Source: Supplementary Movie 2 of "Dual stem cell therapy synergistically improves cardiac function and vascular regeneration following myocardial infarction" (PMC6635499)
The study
The authors test cell treatments for the heart after myocardial infarction in rats. They use cardiomyocytes derived from human induced pluripotent stem cells (hiPSC-CMs), injected into the heart muscle, and a patch loaded with human mesenchymal stem cells, placed on the heart surface.

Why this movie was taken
It is part of the basic description of the hiPSC-CMs in culture, before any use in animals. Human iPSCs (line DF19-9-11T) were grown on Matrigel and differentiated in a dish with small molecules: CHIR99021 for 48 h, then the Wnt inhibitor C59 for 48 h, then cardiomyocyte medium, with L-lactic acid from day 10 to 15 to select cardiomyocytes. The day of differentiation filmed is not stated. The view is a single panel of transmitted light, apparently phase contrast, with no fluorescent marker described; the yellow tint of bright spots is not explained. The paper says live images were taken on a Lumascope 720 microscope. No clock is printed and the frame interval is not given. Scale bar 100 µm.

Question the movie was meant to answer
What do the cells in this differentiated culture do over time, and is any behaviour shared across the field or limited to some cells?

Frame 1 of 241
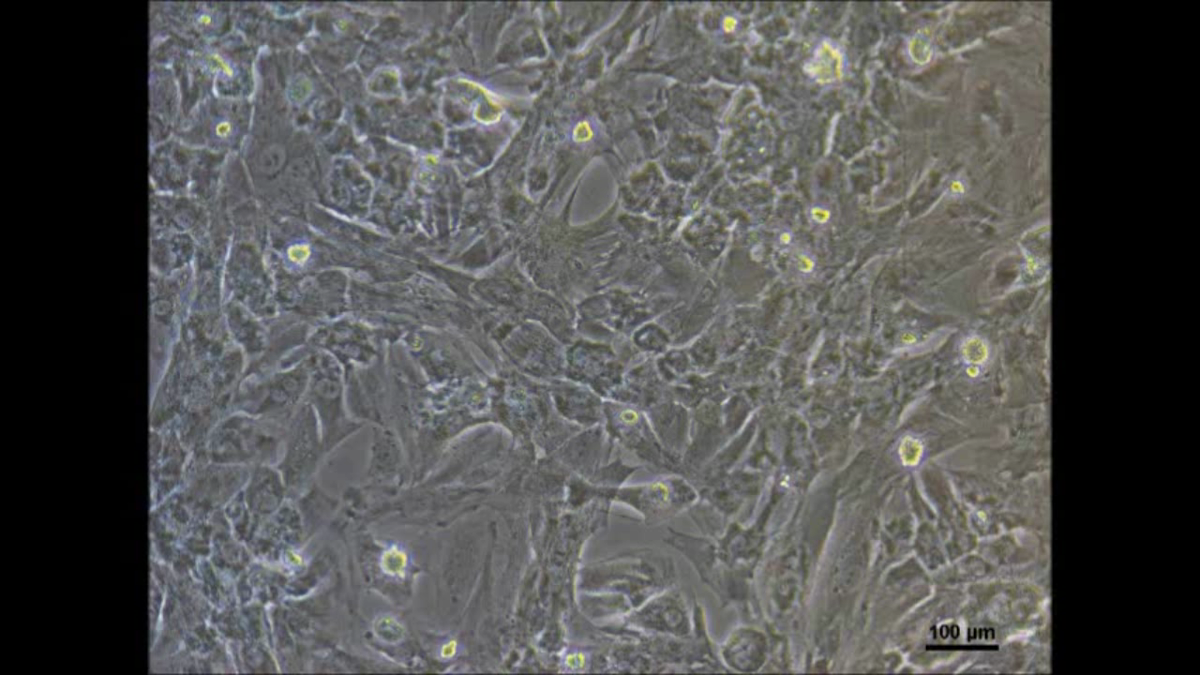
This culture is human heart muscle made in a dish: CHIR99021 switches on Wnt signalling to push iPSCs toward mesoderm, then C59 blocks Wnt so that mesoderm can become cardiac. Lactate selection favours cardiomyocytes, which can burn lactate when many other cells cannot, though some non-muscle cells usually survive. In other work, young hiPSC-CMs fire spontaneously, because pacemaker currents and calcium cycling depolarise a membrane poorly held at rest by weak inward-rectifier current. Calcium entry triggers release from internal stores, calcium binds troponin and the sarcomeres shorten; gap junctions can pass the excitation on. The movie can therefore test whether these cells contract, and whether they do so together or as isolated islands.

The cells now form a nearly confluent but uneven layer. Thick, granular cells pack into clusters with bright borders, probably cardiomyocyte-rich, while thin, widely spread cells, some showing clear nuclei and nucleoli, lie between them and could be stromal cells or flattened cardiomyocytes. Elongated cells align in strands that bridge clusters, possible routes for force or excitation, and a few gaps remain bare. Scattered round, refractile bodies are probably dead or detaching cells. Without a marker, shape cannot settle identity, and one still frame cannot show whether any cell is contracting or relaxed.

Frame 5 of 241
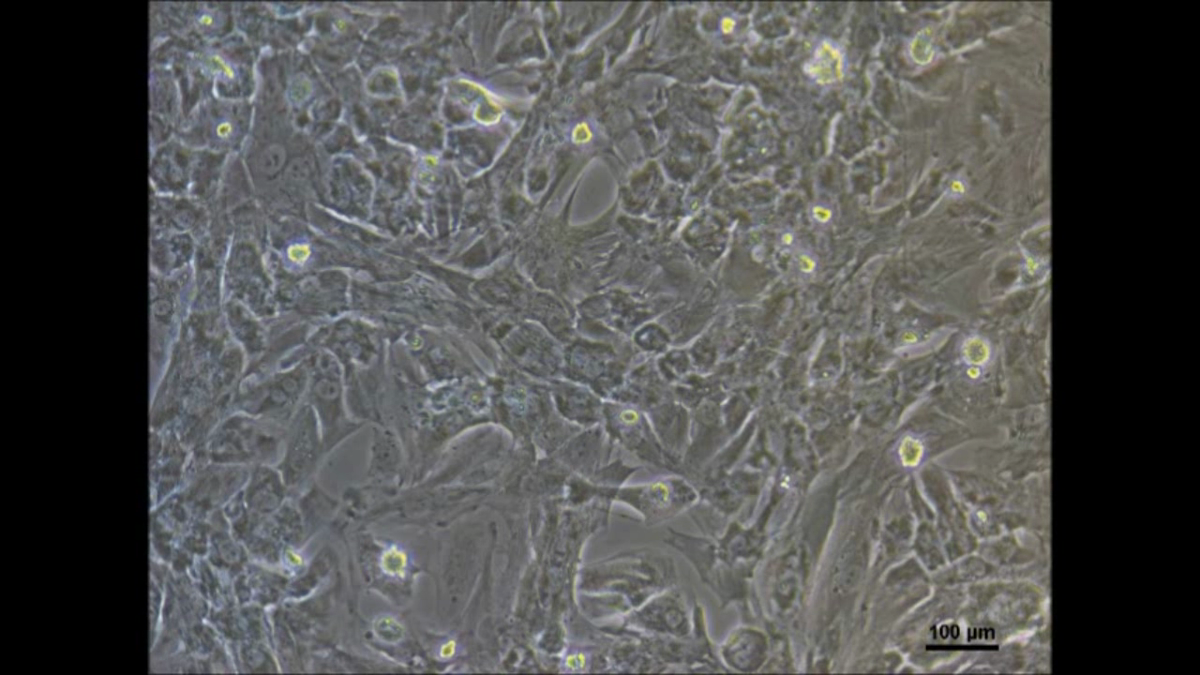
The layer is relaxing from a contraction that was already under way at frame 1, and it does so in many places at once. Beside the oval bare gap, the loose body moves about 2.5 µm back toward the gap, while the bodies over the granular cells farther along move 2–3 µm the other way. Bodies that separate mean that the cells between them are lengthening. Granular cells in the lower cluster on the strand side move about 3.5 µm, and the paired bodies on the opposite edge about 2 µm.

Opposed directions rule out stage drift. Falling calcium, cross-bridge detachment and elastic recoil would explain them, with the loose bodies carried passively, although calcium is not imaged and stretch by an active neighbour could look similar at any one spot. The body at the lower edge has moved only about 1 µm, and the flat spread cells lower down, with the body resting on them, barely move. The gap persists, and no cell migrates, divides or detaches. Displacements that return and repeat would establish beating.

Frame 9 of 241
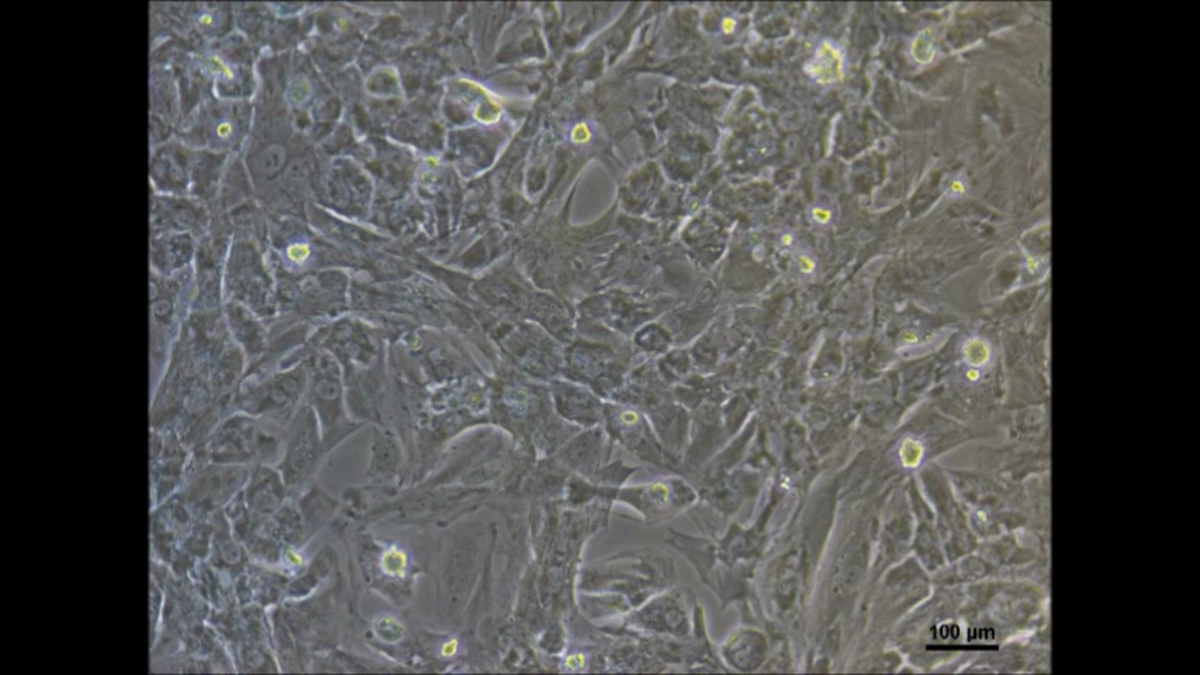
The layer finishes relaxing, and the last shifts die away by about frame 7. The body beside the oval gap eases another 1–1.5 µm, and those over the neighbouring granular cluster settle by 1–2 µm, partly back along their path. The largest late movement is lower down: the loose body at the lower edge moves about 3.5 µm, most of its recoil, after the cells by the gap had already released. Granular cells in the lower cluster on the strand side also swing back by about 3 µm.

Tissue springing back at different times would explain this. Each patch is released when its own cross-bridges detach and when its neighbours stop pulling, so a late patch may be excited later, relax more slowly or simply be held longer by adjacent cells. The swing back of some clusters suggests a brief tug of war between patches. Between frames 7 and 9 almost nothing moves, so the sheet has reached a resting shape. The flat spread cells lower down stay still throughout. One relaxation does not yet prove a repeating beat.

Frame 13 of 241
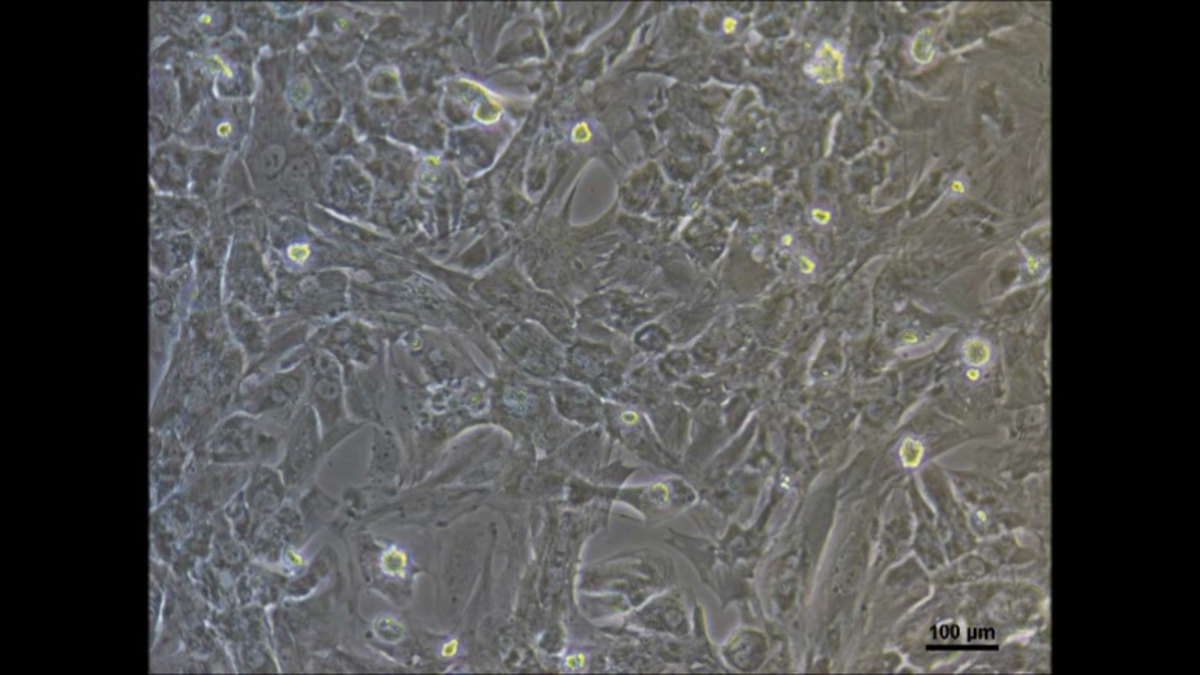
The layer rests, and then the first cells begin to pull at the very end of the interval. From frame 9 to 12 the granular cells, strands and loose bodies hold their positions to within about 0.1 µm. This is probably diastole: in cardiomyocytes, SERCA and the sodium–calcium exchanger have by then lowered cytosolic calcium, few cross-bridges remain, and pacemaker currents carry the membrane back toward threshold. None of that is visible in unlabelled cells.

At frame 13 separate patches shift together in one step. A body over the granular cells beyond the oval gap moves about 1.5 µm, granular cells in the lower cluster on the strand side about 1 µm, and the body beside the gap about 1 µm. The body at the lower edge, the outer bodies beyond the gap and the flat spread cells have moved 0.5 µm or less. A sudden step after stillness argues against crawling and fits the start of a contraction. Patches nearly a millimetre apart starting together suggests a shared trigger, though it does not show whether the signal is electrical. The frame interval is unknown, so the pause cannot be timed.

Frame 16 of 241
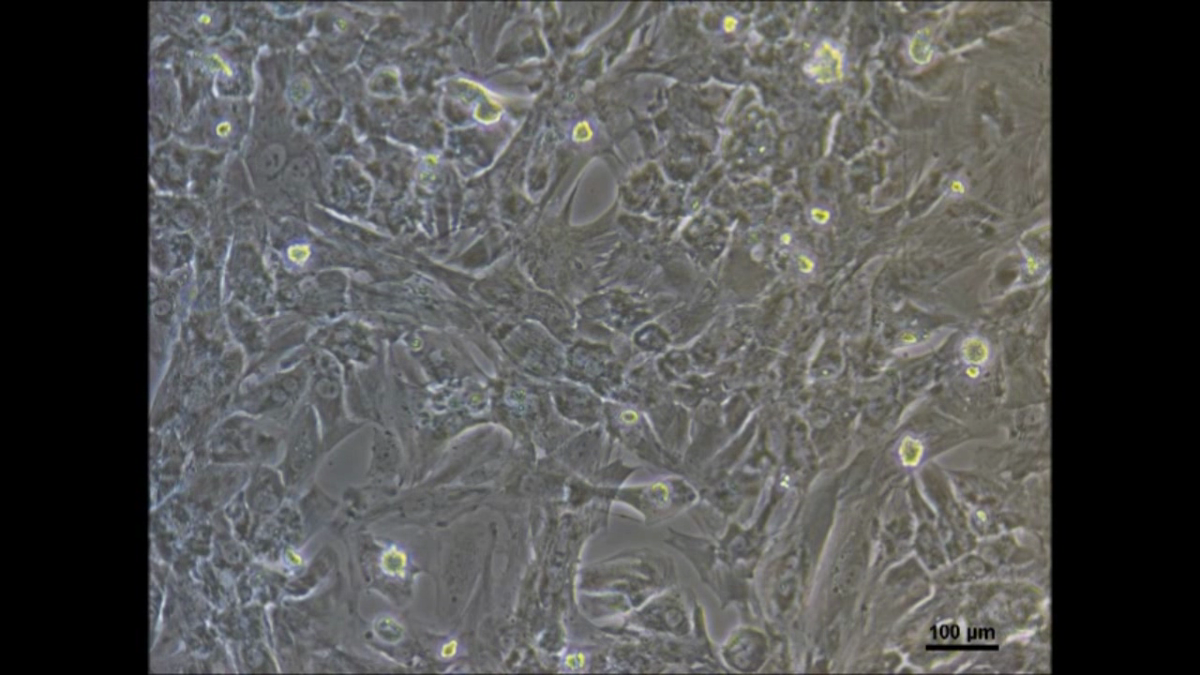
The sheet contracts, and most of the movement comes in one quick step at frame 15 that it then holds. The body beside the oval gap moves about 2 µm toward the granular cells beyond the gap, and the bodies over and past those cells move 1–2 µm back toward it, so that patch of tissue is shortening. The body over the strand on the far side of the gap moves about 1.5 µm. The pull is not confined to this area: the paired bodies on the outer edge of the culture move about 2 µm, and the body at the lower edge and the lower granular cluster on the strand side about 1.5 µm.

Opposing directions argue against stage drift, and the sudden onset argues against crawling. Shortening sarcomeres would explain it, probably after a calcium rise, with force passing through cell junctions to neighbours that may be only passive. The flat spread cells lower down and the body resting on them stay still, so they neither shorten visibly nor yield to the pull. The sheet has now shown both relaxation and contraction, but not yet a repeated rhythm.

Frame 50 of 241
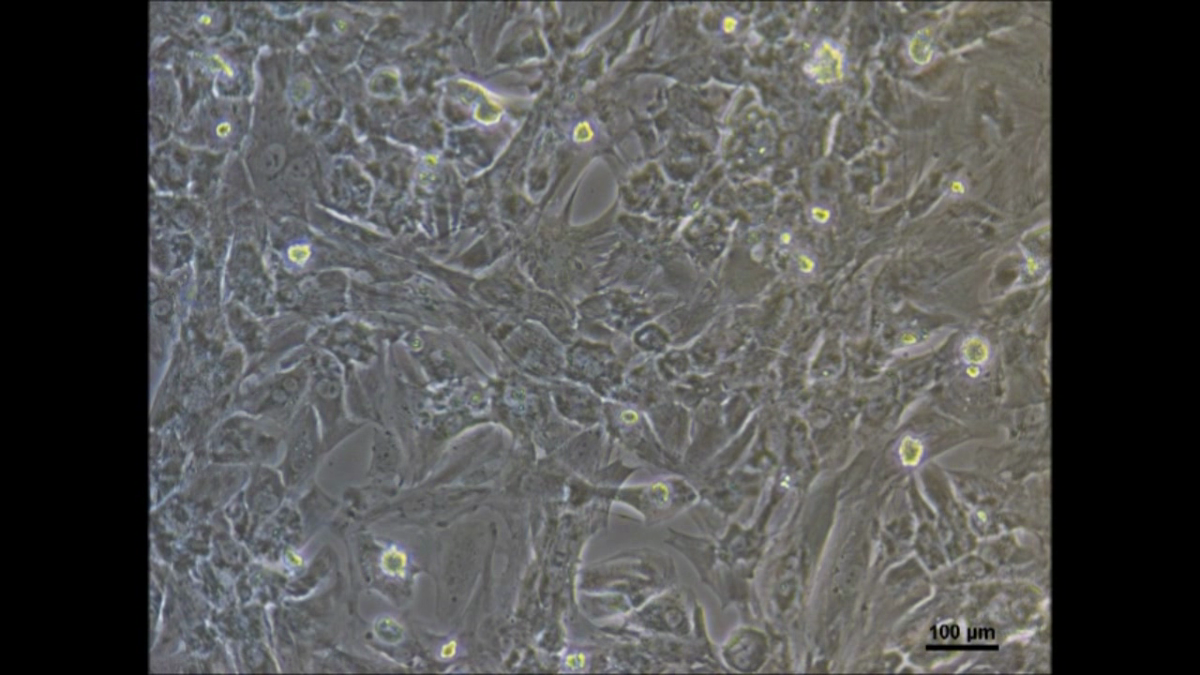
The culture is now shown to beat: the tissue releases and pulls in again twice in this interval, with new contractions near frames 31 and 47. The body beside the oval gap and those over the granular cells beyond it move apart and draw together again, the gap body by about 3.5 µm, ending almost where it was at frame 16. It stays drawn in for about 6–7 frames of each 16-frame cycle, so contraction is the shorter phase and diastole the longer.

The near-exact return points to elastic recoil, probably from titin inside the cells and from stretched neighbours and their adhesions, once calcium falls and cross-bridges detach. Other parts of the sheet beat in step. The strand across the gap moves about 2 µm, the outer paired bodies about 3 µm, the lower granular cluster on the strand side about 4 µm and the body at the lower edge about 3.5 µm. That last body pulls in and releases a frame or two later than the one by the gap. The flat spread cells lower down stay still: they may be non-muscle, uncoupled, or too weak or firmly anchored to shorten visibly.

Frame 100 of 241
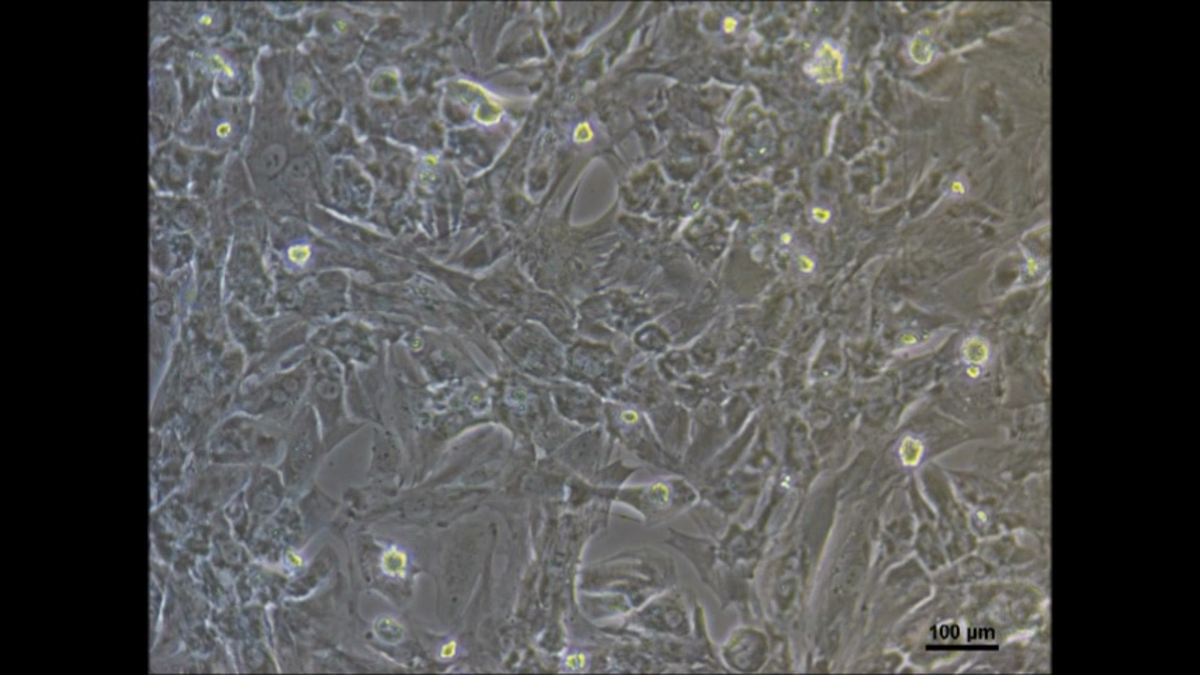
The culture keeps beating as one rhythmic sheet, and it has the same form after three more contractions, which begin near frames 64, 80 and 97. Each time the body beside the oval gap is drawn about 3.5–4 µm toward the granular cells beyond it and then released. By frame 100 the loose bodies are almost exactly where they were at frame 50, with no obvious weakening or accumulated displacement.

Such repeatable motion implies that ATP supply, calcium removal and store refilling are keeping pace with the beats, probably driven by spontaneous pacemaking within the culture, though neither calcium nor voltage is visible. Adhesions evidently hold: the gap, strands and cell borders persist. On the far side of the gap, the strand and the granular cells move about 2 µm on the same beats, while the flat cell with the clear nucleus among them moves no more than about 0.5 µm. Its neighbours therefore pull past a cell that is stiff, firmly attached or slack at its edges. It could still be electrically coupled to them without shortening.

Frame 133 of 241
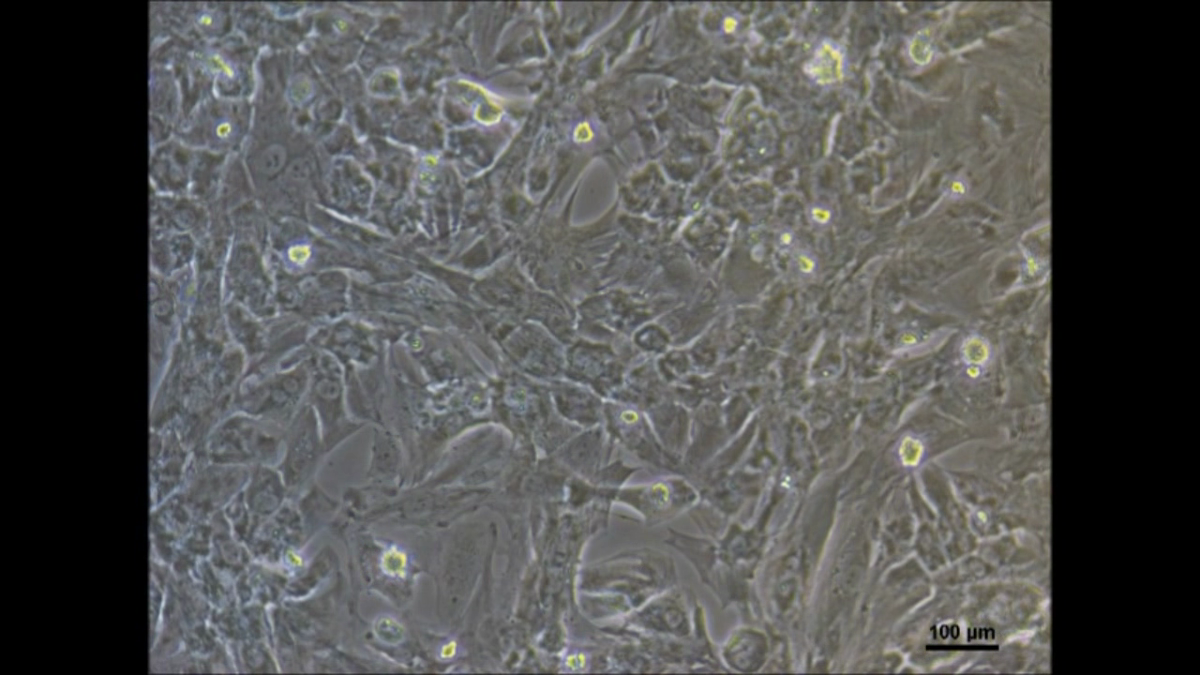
The sheet keeps a regular beat, with no visible wear on the tissue. Contractions begin near frames 113 and 131; between them the body beside the oval gap eases back about 3.5–4 µm and stays out for more than half the cycle. Drawn-in moments at frames 16, 50, 100 and 133 all fit a period of about 16.4 frames. That suggests steady pacing, by one source or by several pacemaker cells synchronised through gap junctions. The image is refreshed only every two or three frames, so small irregularities would be missed.

The gap, strands and cell borders match frame 100, so neither lasting shortening nor tearing has built up. Across the gap, the strand and granular cells pull in on the same beats by about 2 µm, and the lower granular cluster on that side by about 4 µm. The flat cell with the clear nucleus and the spread cells lower down still hardly move. They are probably held by their own adhesions or damp the pull, but they could still be excited; only calcium or voltage imaging would tell.

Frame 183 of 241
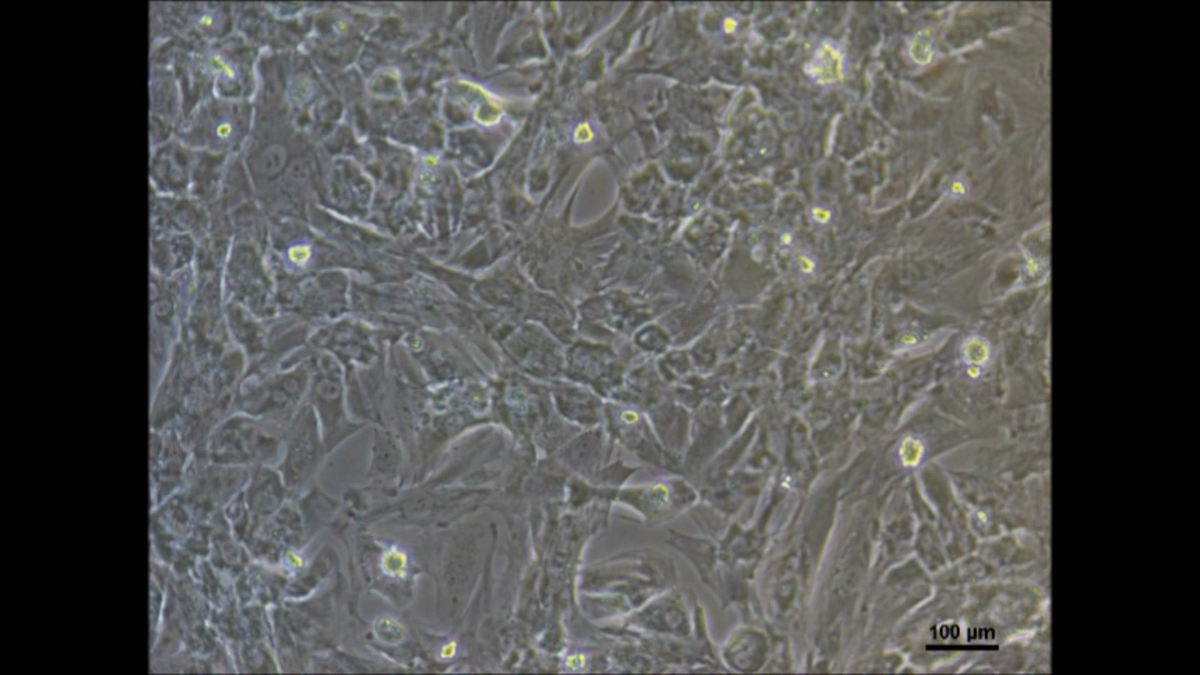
The sheet keeps beating at the same rhythm and the tissue has settled into no new shape. Three further contractions begin near frames 145, 162 and 177. In the latest cycle the body beside the oval gap eases away by about 3.5 µm within a few frames, stays out for much of the cycle and is drawn back toward the granular cells beyond the gap. It is still drawn in at frame 183, which fits a period of about 16.4 frames.

That constancy suggests stable automaticity, from one dominant source or from several coupled pacemaker cells, which would look just as regular. Loose bodies, gap and cell borders match frame 133, so each beat's strain is probably recovered elastically rather than remodelling adhesions. Across the gap the strand and the body near the upper edge follow every beat by about 2 µm. The flat cell with the clear nucleus moves by about 0.5 µm or less, so what differs between neighbours is how much they are displaced, not which rhythm they follow.

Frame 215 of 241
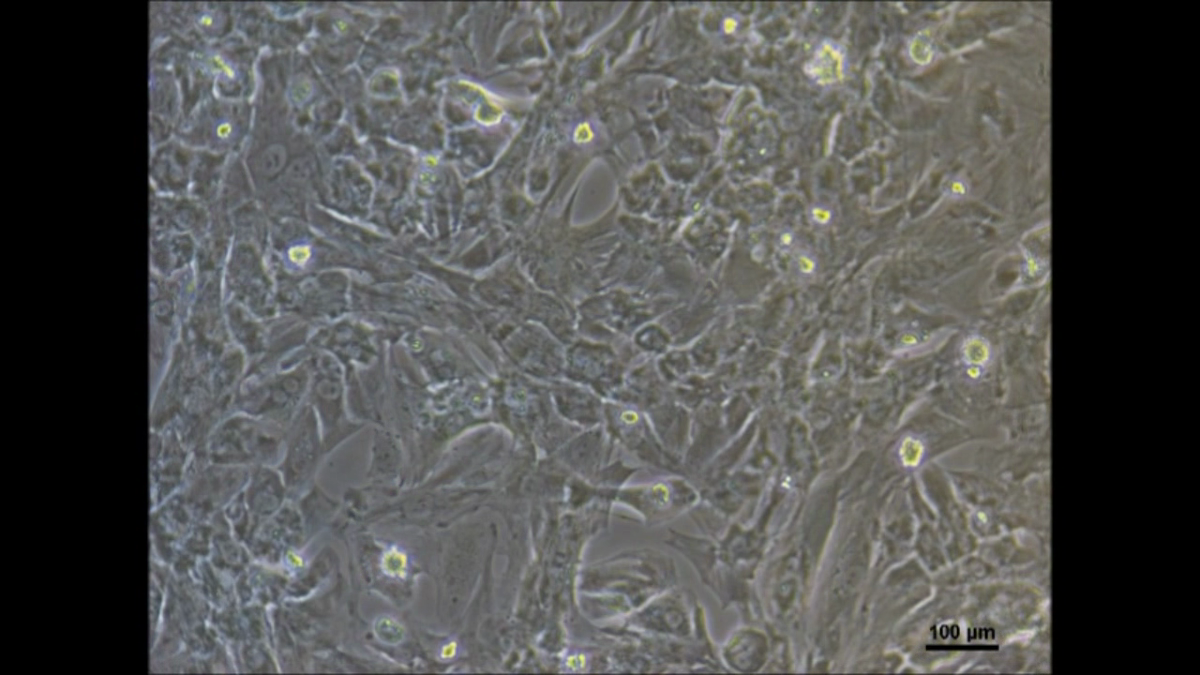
The sheet still contracts rhythmically and has the same form about two beats after frame 183. Within the latest cycle, the body beside the oval gap eases away from the granular cells beyond it by about 3.5 µm, stays out through the middle, and is drawn back just before frame 215. That return fits about twelve beats since frame 16, at about 16.4 frames each.

Because the relaxed position recurs as well as the drawn-in one, these cells show no sign of failing to relax, as they might if calcium removal lagged and cross-bridges stayed attached between beats. The loose bodies give only a coarse readout, so small differences in beat strength could be missed.

The gap, strands and cell borders match frame 183, so these brief loads have not visibly rearranged adhesions. The strand across the gap and the granular tissue at the lower edge share the rhythm, by about 2 µm and 3.5 µm. The flat cell with the clear nucleus and the spread cells lower down hardly move, which leaves their electrical coupling unresolved.

